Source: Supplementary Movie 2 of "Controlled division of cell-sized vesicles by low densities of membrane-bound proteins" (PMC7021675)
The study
The authors work with giant unilamellar vesicles (GUVs), cell-sized artificial lipid vesicles made of POPC, POPG and cholesterol; there are no living cells. His-tagged GFP in the outside solution binds reversibly to NTA anchor-lipids in the outer membrane leaflet, making the two sides of the membrane asymmetric. They test how the amount of bound protein affects vesicle shape.

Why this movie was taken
It follows one GUV, dumbbell-shaped at the start (two rounded membrane segments joined by a neck), while the outside GFP concentration is raised from 0.78 to 15.6 nM. The membrane contains 1 mol% anchor-lipids. More GFP is added after 02:13; the label "+GFP-HIS" refers to this protein. Single greyscale panel with no colour-coded marker; it looks like transmitted light, but the imaging mode is not stated for this movie. The printed clock is in min:sec, from 00:00 to 08:09. Scale bar 5 µm.

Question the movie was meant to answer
What happens, if anything, to the shape and arrangement of the vesicle when the outside GFP concentration is increased, and when?

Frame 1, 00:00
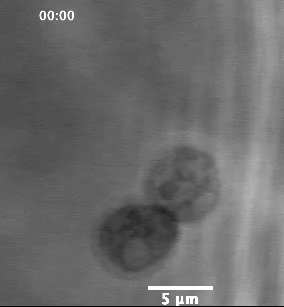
The vesicle is a closed lipid bilayer with no cytoskeleton or motors, so its shape depends on membrane area, enclosed volume and how strongly the bilayer prefers to curve. GFP binds through its His-tag to NTA lipids in the outer leaflet only. With 1 mol% anchors and nanomolar protein the bound layer is sparse rather than crowded, yet such one-sided binding is reported to give the membrane a large positive spontaneous curvature, favouring outward bulging (PMC10784401). A dumbbell suits that preference: two rounded segments supply the excess area, and a narrow neck joins them. From membrane-elasticity theory, a higher spontaneous curvature squeezes a closed neck harder, opposed by the cost of cutting and resealing the bilayer. Raising outside GFP twentyfold therefore tests whether the neck holds, reshapes or breaks; binding is reversible, so coverage should follow concentration.

Now, at 0.78 nM GFP, the vesicle is a dumbbell of two nearly equal segments, each about 6 µm across and pressed close together. The neck is too narrow to resolve, so its continuity comes from the background rather than from this frame. The rounded outlines fit a nearly closed neck. Both segments hold smaller rounded bodies, probably internal vesicles. The darker look of one segment may reflect focus or contents, and alone does not show that the two interiors are separate.

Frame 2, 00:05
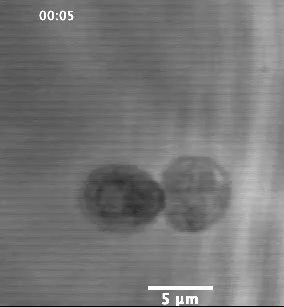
The dumbbell turns as one unit, keeping its two-segment shape at the starting GFP concentration. The line joining the segments swings by about 45° in 5 s, yet they still touch, their centres remain about 5.5 µm apart, and neither clearly gains size at the other's expense. That fits a narrow membrane neck tethering them while letting the pair tumble, although two adhering vesicles could also turn together. Unaided Brownian rotation of a body this large should be only a few degrees in this time, so gentle flow in the chamber probably helped turn it.

The contact now lies more nearly side-on, with an indentation on either side, but the neck itself is still unresolved. The darker segment tapers slightly toward it; movement during image acquisition could produce this, so it is not good evidence for a neck opening. The pale internal body remains in the half away from the contact, if it is the same one.

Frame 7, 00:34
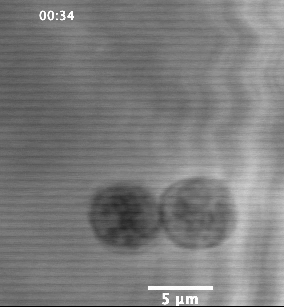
The vesicle keeps its two-segment form for this half minute at 0.78 nM GFP, which gives a steady baseline before more protein arrives. Its segments drift together but stay in contact, with centres about 5.7 µm apart, and they finish as nearly round bodies of similar size. The darker segment's taper has gone. Its outline was stretched in different directions within seconds before rounding, which fits distortion by movement during acquisition better than opening of the neck.

A pale round body in the darker segment, probably an internal vesicle, moves from the half away from the contact to beside it by 00:17–00:29, then is hard to make out. If it is the same body, it is loose in the lumen, yet it is not seen crossing into the neighbour, as expected for a narrow neck. The darkness difference persists even though both rims are now fairly crisp, so focus alone is a weaker explanation and trapped internal material more likely. Small solutes could still pass through an open neck.

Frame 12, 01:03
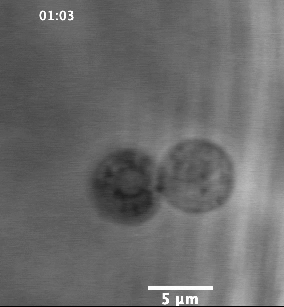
The dumbbell stays intact through its first minute at 0.78 nM GFP, so low protein coverage alone is not visibly closing off or splitting it on this timescale. Its segments drift and tilt together by 10–20°, with centres 5.4–5.7 µm apart and both still about 5.5–6 µm across, so neither is visibly draining into the other. A neck would hold them this way, though adhesion between separate vesicles still cannot be excluded.

Both segments probably contain smaller vesicles free to move in the lumen. A ring-shaped body about 2 µm across appears in the paler segment at 00:52, and a similar one is sharp in the darker segment at 01:03, helped by fainter scan stripes. No body is seen crossing between them, so these are more likely different vesicles passing through focus. The dark patch at the contact marks roughly where the neck should lie, but overlapping membranes or a small internal body could also produce it.

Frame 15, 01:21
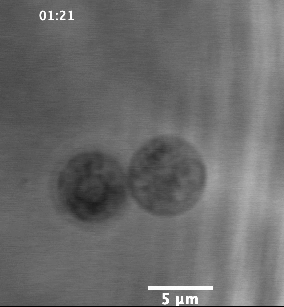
The vesicle is still holding its two-segment form at 0.78 nM GFP, with no sign of fission or of a widening neck. Its segments tilt by about 10° and swing back while drifting roughly 2–3 µm together, in two steps during the first and the last 6 s. Their centres go from about 5.5 to 5.8 µm apart, but the outlines still meet; the pair probably lies flatter in the focal plane, which would also show more of the gap on either side of the contact. Shared drift again fits a tether, without excluding adhesion.

The darker segment keeps a round body about 2 µm wide near its middle throughout, most likely one internal vesicle that is loose or only weakly confined. The paler segment's contents rearrange within seconds, as expected for small vesicles diffusing through focus in a fluid lumen. The dark patch at the contact has gone although the segments stay joined, so it was a poor marker of the neck and more likely internal material or membrane overlap.

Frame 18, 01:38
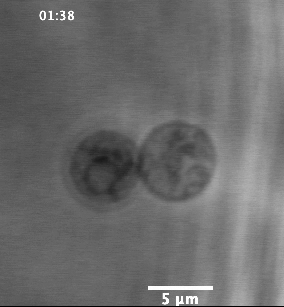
The vesicle remains a two-segment body at 0.78 nM GFP, and its connection behaves more like a flexible link than a rigid one. The projected distance between centres goes from about 5.8 to 6.0 µm, then 5.4 and back to roughly 5.6 µm, while both segments stay near 5.5–6 µm across. The outlines overlap when the distance is shortest, so the pair is probably tipping out of the focal plane rather than merging through a widened neck. Lasting contact fits a narrow tether but still allows adhesion.

The darker segment's internal vesicle, about 2 µm wide, moves from mid-lumen to the far rim within 6 s, drops from clear view, and a similar ring is back near the middle by 01:38. Brownian motion in a watery lumen can account for that, which strengthens the case that it is loose. Dark material reappears beside the contact, but as before it does not resolve the neck.

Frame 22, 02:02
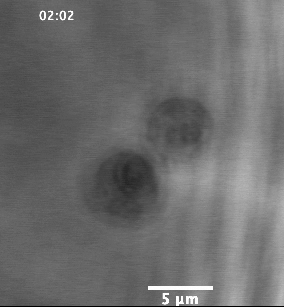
The vesicle swings as a pair by about 40°, still at 0.78 nM GFP, so this is motion and not a response to added protein. The turn is steady and in one direction after 01:44, at roughly 13–16° every 6 s, which points to slow chamber flow adding to Brownian rotation. Staying paired through such a turn again fits a tether, without excluding adhesion.

The projected distance between centres rises from about 5.4 µm at 01:44 to 6.1–6.3 µm, and a faint gap seems to open at the contact. Both rims blur as the segments leave focus, so fission or a stretched neck cannot be inferred; a flatter-lying pair with soft edges could look the same. The paler segment's apparent drop from about 6 to 5 µm is also probably defocus, because its neighbour does not clearly swell. The internal bodies in both segments keep rearranging, as expected for loose vesicles in fluid lumens.

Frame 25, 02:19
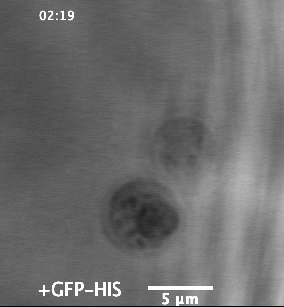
The vesicle is still a two-segment body as the extra GFP goes in, and it shows no shape response yet. The "+GFP-HIS" label is up for 6 s at most, and the protein must still mix into the surrounding fluid and load the outer-leaflet NTA lipids, so coverage has probably risen little.

Before the addition, the pair keeps turning in the same direction, by another 25° to 02:13 but slowing, which fits a weakening flow. Its outlines nearly meet at 02:07, with at most about 0.5 µm of pale fringe between them. The paler segment then measures about 5.5 µm, so its apparent shrinkage at 02:02 was probably defocus. After the addition the pair drifts 1–2 µm and swings back by about 13°, no more than before. Centres stay about 5.8–6.2 µm apart. The gap at 02:19 coincides with the paler segment blurring again, so it is not evidence of fission.

A compact dark body about 3 µm wide now lies against the darker segment's side, giving its edge a slight corner. It is probably an internal vesicle pressed to the membrane, as a similar body was present at 02:02.

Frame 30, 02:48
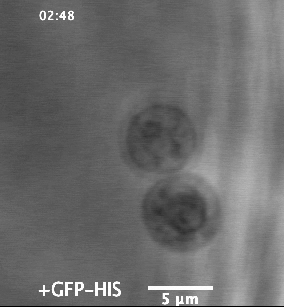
The vesicle has not visibly reshaped or divided within 35 s of the GFP addition. Its outlines meet again with both rims reasonably sharp from 02:42, so the gap at 02:19 was indeed a focus effect. The centres stay 5.8–6.2 µm apart, and the segments measure about 5.5 and 6 µm, as before. Either the protein is still mixing and binding, or the membrane can absorb the coverage so far without changing shape; coverage itself cannot be read here.

The pair swings by about 45°, roughly 30° of it between 02:25 and 02:36, before pausing and turning again. Similar swings came before the addition, so this is probably flow plus Brownian motion. Staying together again favours a tether, without excluding adhesion.

The dark body in the darker segment resolves as a ring about 3 µm wide, well inside a smooth outer rim, which strengthens the case for an internal vesicle. The corner noted at 02:19 was therefore probably this vesicle seen against a defocused rim, rather than membrane being pushed outward.

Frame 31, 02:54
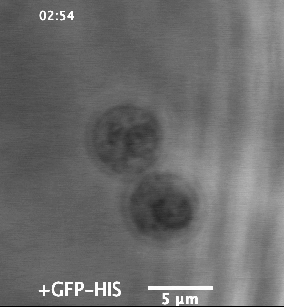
The vesicle still shows no shape response about 40 s after the GFP addition: it remains two rounded segments whose link has neither visibly broken nor widened. The pair drifts about 2 µm and tilts by roughly 14°. The paler segment travels about 2.7 µm and the darker one only about 1.5 µm, yet their centres stay 5.9–6.0 µm apart. Keeping that spacing while moving unequally is what a tethered pair carried and turned by flow would do, though adhesion would look the same.

The darker segment appears to shrink from about 6 to 5.3 µm, but a pale fringe now surrounds its rim and the neighbour stays near 5.4 µm, so this is probably defocus rather than fluid passing through the neck. Its internal vesicle, still about 3 µm wide, now sits nearer the rim away from the contact, while the paler segment's contents rearrange again. Any added GFP on the outer leaflet has therefore not yet produced a visible change.

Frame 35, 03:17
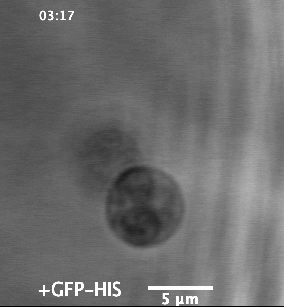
The vesicle shows no clear shape response about a minute after the GFP addition; the main change is that the pair tips out of the focal plane. The paler segment fades into blur from 03:11, while the darker one stays sharp, and their projected centre distance falls from about 5.9 to 4.7 µm. If the true spacing is still near 6 µm, that is a tilt of about 40°, leaving the paler segment nearly 4 µm above or below its neighbour. Both still drift the same way, which fits a tether. However, the contact is hidden, so fission with the paler segment drifting off in depth cannot be excluded.

The darker segment is round and about 6 µm across from 03:00 onward, confirming that its shrinkage at 02:54 was defocus and that it is not losing volume. Its large internal vesicle probably swings round the lumen to the rim farther from the contact, while a second dark body lies nearer the contact. No bud appears on the outer membrane.

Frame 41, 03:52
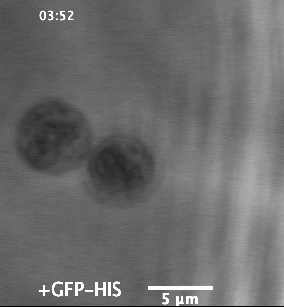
The vesicle still shows no shape response about 100 s after the GFP addition. Its paler segment returns to focus at 03:40–03:46, with the outlines meeting again and the centres about 5.9 µm apart. The short spacing at 03:17 was therefore tilt, and fission followed by drifting away in depth is now unlikely. The pair turns by about 50° until 03:40, then swings back by about 20°, so it is still tumbling together. A faint dark bridge at the contact at 03:40 could mark the neck, but overlapping blur could produce it too.

The darker segment stays round and about 6 µm across until 03:46; its smaller core and pale fringe at 03:52 suggest defocus or movement, not lost volume. Its 3 µm internal vesicle crosses the lumen, ending nearer the contact, with smaller bodies around it. With both segments near focus at 03:46, their lumens look similarly grey, so the darkness difference probably comes from focus and internal vesicles rather than from dissolved material trapped on one side, as I suggested earlier.

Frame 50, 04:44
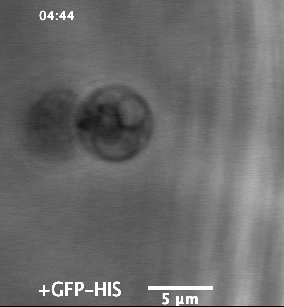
The vesicle shows no clear shape response 2.5 minutes after the GFP addition: it remains two rounded segments moving together, with no bud on either outline. The darker segment is sharp, round and about 6 µm across again from 04:15, confirming that its smaller look at 03:52 was an imaging effect. A pale gap at 04:09–04:15 closes by 04:27, so it does not show fission. The pair then turns by about 30° and tips in depth: the paler segment blurs, and the projected centre distance falls from about 5.8 to 4.5 µm, much as at 03:17. The outlines now overlap, hiding the neck.

The darker segment's lumen holds several membrane-bound bodies: the dense ring lies nearer the contact at 04:04–04:15, and a clear compartment about 2 µm wide now sits against the far rim. These are probably existing internal vesicles moving through focus. Protein bound to the outer leaflet should favour outward bulging, making new inward buds an unlikely GFP response.

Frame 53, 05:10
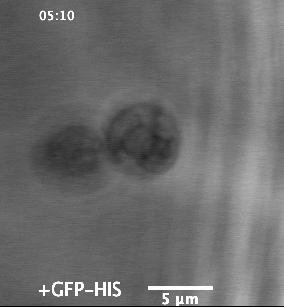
The vesicle remains a two-segment body about three minutes after the GFP addition, with no clear shape response. A delay is plausible: without stirring, a protein of GFP's size diffuses only about 0.2 mm in three minutes, and nanomolar protein then needs time to load the outer-leaflet NTA lipids. How far coverage has risen cannot be read here.

The darker segment stays round and about 5.8 µm across. Both segments move 2–3 µm the same way between 04:56 and 05:10, as a tethered or adhering pair would. Their projected spacing grows from about 5 to 5.7 µm as the outlines stop overlapping, which fits the pair tipping back flatter. The paler segment is still blurred, so its dense core and soft halo do not show shrinkage.

At 04:50 the clear compartment in the darker segment shows its own curved boundary, set off from the outer rim, which strengthens the case for an internal vesicle. By 04:56 a dense ring occupies mid-lumen instead, so the internal vesicles keep rearranging.

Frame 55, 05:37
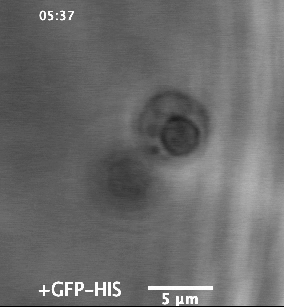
The vesicle keeps its two-segment arrangement about 3.5 minutes after the GFP addition, with no clear shape response. The pair turns by roughly 35–40°, most of it before 05:23. The paler segment travels about 4.5 µm and the darker one only 2.5–3 µm, yet their projected spacing stays near 5.7 µm. Such a turn at nearly constant spacing fits an unbroken tether, though adhesion would look the same. The paler segment fades further out of focus, so its size and the state of the neck cannot be judged.

The darker segment remains about 5.5–5.8 µm across. Its dense internal vesicle resolves at 05:37 as a sharp ring 3 µm wide, the size seen since 02:48, so it is probably the same body coming into focus and not a new bud. The outer rim looks softer and slightly uneven, probably because focus now favours the internal vesicle. A dark spot under 1 µm wide beside the contact could be a small internal vesicle or the neck region.

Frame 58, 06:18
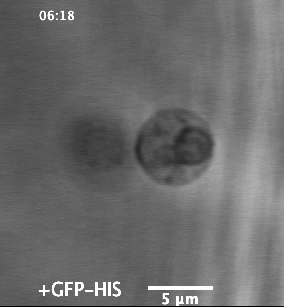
The vesicle shows no clear sign of division about four minutes after the GFP addition. The pair keeps its orientation until 05:51, then turns by about 50°, mostly after 06:05. The projected centre spacing falls from about 5.7 to 5.1 µm with the outlines overlapping, as it did when the pair tipped in depth before. It then rises to about 6 µm with a narrow pale gap, no wider than those at 02:25 and 04:09, which opened beside a blurred segment and closed again. This gap is therefore not evidence of fission. Turning as a pair and returning to contact spacing fits an intact tether, although the blur hides the neck.

The darker segment is smooth, round and about 6 µm across at 05:51 and 06:18, so its uneven rim at 05:37 was a focus effect. No neck stub shows on its side facing the neighbour. Its 3 µm internal vesicle has moved to the rim away from the neighbour, still free in the lumen.

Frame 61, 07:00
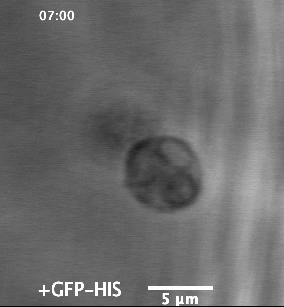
The two segments most likely still travel as a pair about 4.5 minutes after the GFP addition, although one frame leaves doubt. The line joining them turns steadily by about 40° while the pair seems to tumble in depth. The paler segment is nearly hidden by the darker one at 06:32, then appears deeply blurred with a clear gap at 06:46. By 07:00 it overlaps its neighbour again, with a projected spacing near 5 µm. Strong tilt explains the short spacings. At 06:46 the centres appear about 6.3–7.2 µm apart, depending on where the blurred edge is placed. Two touching 6 µm spheres cannot appear 7 µm apart, so a stretched tether or a cut neck is possible, but that uncertainty is too large to establish either. More bound outer-leaflet GFP should raise spontaneous curvature and squeeze the neck harder; nothing here reports the neck itself.

The darker segment remains about 6 µm across with no bud. Its slight corner at 07:00 is probably movement during acquisition, and its 3 µm internal vesicle still lies away from the neighbour.

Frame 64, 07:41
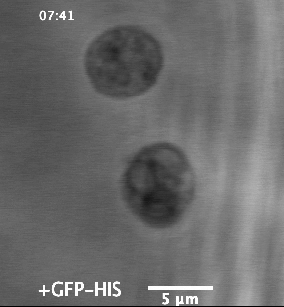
The vesicle has divided into two separate bodies by 07:41, most likely because its membrane neck was cut. At 07:14 and 07:27 the segments still lie side by side, with centres about 6.5 and 7.1 µm apart and less than about 1 µm between their nearest edges. At 07:41 the centres are 9.8 µm apart, leaving nearly 4 µm of clear solution between two outlines both near focus, so tilt or blur cannot explain it. The authors' movie legend places neck fission after 07:27, about 5 minutes after the addition. The slightly wide spacing just before could mean a stretched link or a neck already cut, because the neck is not resolved. In the last 14 s the paler body moves about 2.3 µm straight away from its neighbour and the darker one recedes only about 0.3 µm, while both drift about 1 µm sideways together.

Both daughters stay about 6 µm across and keep their internal vesicles, so the bilayer probably resealed without bursting. With no division machinery present, outer-leaflet GFP probably raised spontaneous curvature until constriction overcame the neck's fission barrier, put at about 20 pN for such vesicles (PMC10784401). Flow and Brownian motion then separated the halves. A very thin tether would be invisible here, and release of two adhering vesicles is not excluded by these frames. The darker daughter's elongation is probably movement during acquisition.

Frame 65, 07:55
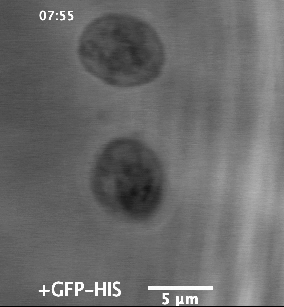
The two daughters remain apart, which strengthens the case that the neck was cut rather than briefly stretched or hidden by tilt. Their centres are still about 10 µm apart, with nearly 4 µm of clear solution between them and no visible strand. They also move unequally, about 2.4 µm for the darker daughter and 0.9 µm for the paler one, in different directions, as separate bodies in gentle flow would. The roughly constant spacing means continued drifting apart is not shown, and an invisible tether still cannot be ruled out.

Both daughters keep their internal vesicles and show no large loss of size, consistent with two sealed compartments. The darker one is still elongated, and the paler one now is too (about 6.6 by 5.7 µm), along a different axis. Movement during acquisition could cause this, but its persistence makes real flexibility more plausible than I suggested at 07:41: each daughter may have inherited slightly more membrane than a sphere needs. Neither buds or divides again.

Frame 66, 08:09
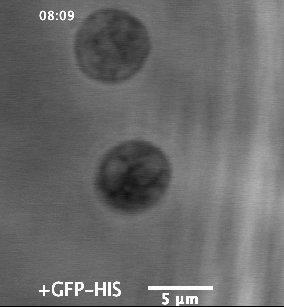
The two daughters are still separate and have settled into nearly perfect spheres, the shape expected of sealed vesicles with little spare membrane. Both are now about 5.8 µm across, their centres roughly 10.2 µm apart with about 4.4 µm of clear solution between them. The paler one moves about 0.8 µm and the darker one 0.4 µm, in different directions, so the shared drift has not returned. Both rounded up together, so the elongation at 07:55 was more likely distortion by movement than the inherited excess membrane I suggested.

Neither daughter shows a neck stub, lost volume or a new bud, and internal vesicles remain in both. That favours a clean cut through a narrow neck, probably driven by the spontaneous curvature that added outer-leaflet GFP generates; an invisible tether or released adhesion is not strictly excluded. This vesicle alone links the division to GFP only by timing: about five minutes side by side after the addition, then separation, unmistakable by 07:41.

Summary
The vesicle is a closed lipid bilayer with no division machinery, so membrane area, enclosed volume and preferred curvature set its shape. His-tagged GFP binds only to outer-leaflet NTA lipids; even a sparse one-sided layer is reported to generate a large spontaneous curvature, which in membrane-elasticity theory squeezes a closed neck until it is cut, at about 20 pN (PMC10784401). At 0.78 nM GFP (00:00–02:13) the vesicle stayed a dumbbell of two segments, each about 6 µm across, tumbling as a pair probably through flow and Brownian motion. After GFP was added, the segments stayed side by side for about five minutes, to 07:27, with no bud; gaps at the contact came and went with focus and tilt. By 07:41 two bodies lay about 10 µm apart with clear solution between them, and they stayed apart to 08:09 as spheres about 5.8 µm across. The bilayer neck was probably cut and resealed without obvious loss of contents. The neck was never resolved, so its constriction is inferred.

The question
After the outside GFP concentration was raised, the dumbbell divided into two vesicles of nearly equal size. The segments are still adjacent at 07:27; separation is unmistakable at 07:41, about 5.5 minutes after addition, and persists at 07:55 and 08:09. The authors' legend also places fission after 07:27. The spacing was already slightly wide at 07:14–07:27, and perhaps at 06:46, so these frames alone do not exclude a somewhat earlier cut. The movie answers clearly that the arrangement changed, but only partly why. An invisible tether or release of two adhering vesicles is not strictly excluded, and bound GFP was not measured. The stable baseline (00:00–02:13) supports GFP as the cause by timing alone; a flow-only control is missing. A companion movie fits the same idea in reverse: lowering GFP reopened a neck and the bud was taken back into its vesicle.

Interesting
The vesicle divided only after a delay of about five minutes. Slow mixing and binding, or a wait to cross the neck's fission barrier, could explain it. The delay is clear; its cause is a guess. In the companion washout movie GFP took minutes to clear a dead-end channel about 0.2 mm deep, so slow delivery is plausible. Imaging GFP fluorescence on the membrane throughout, with fast mixing, would separate these.

Both daughters kept internal vesicles (sharpest in the darker segment at 05:37), and none was seen crossing between segments. The neck may have been too narrow for them well before the cut. I am moderately sure; focus could hide a crossing. Bleaching a lumenal dye in one segment would test whether even small solutes pass.

The darker daughter still looks darker at 08:09, with both near focus, although the lumens looked similarly grey at 03:46. Their internal vesicle loads may differ, so equal outer size would not mean equal contents. I have low confidence; a membrane dye with confocal stacks, plus phase imaging, would tell.

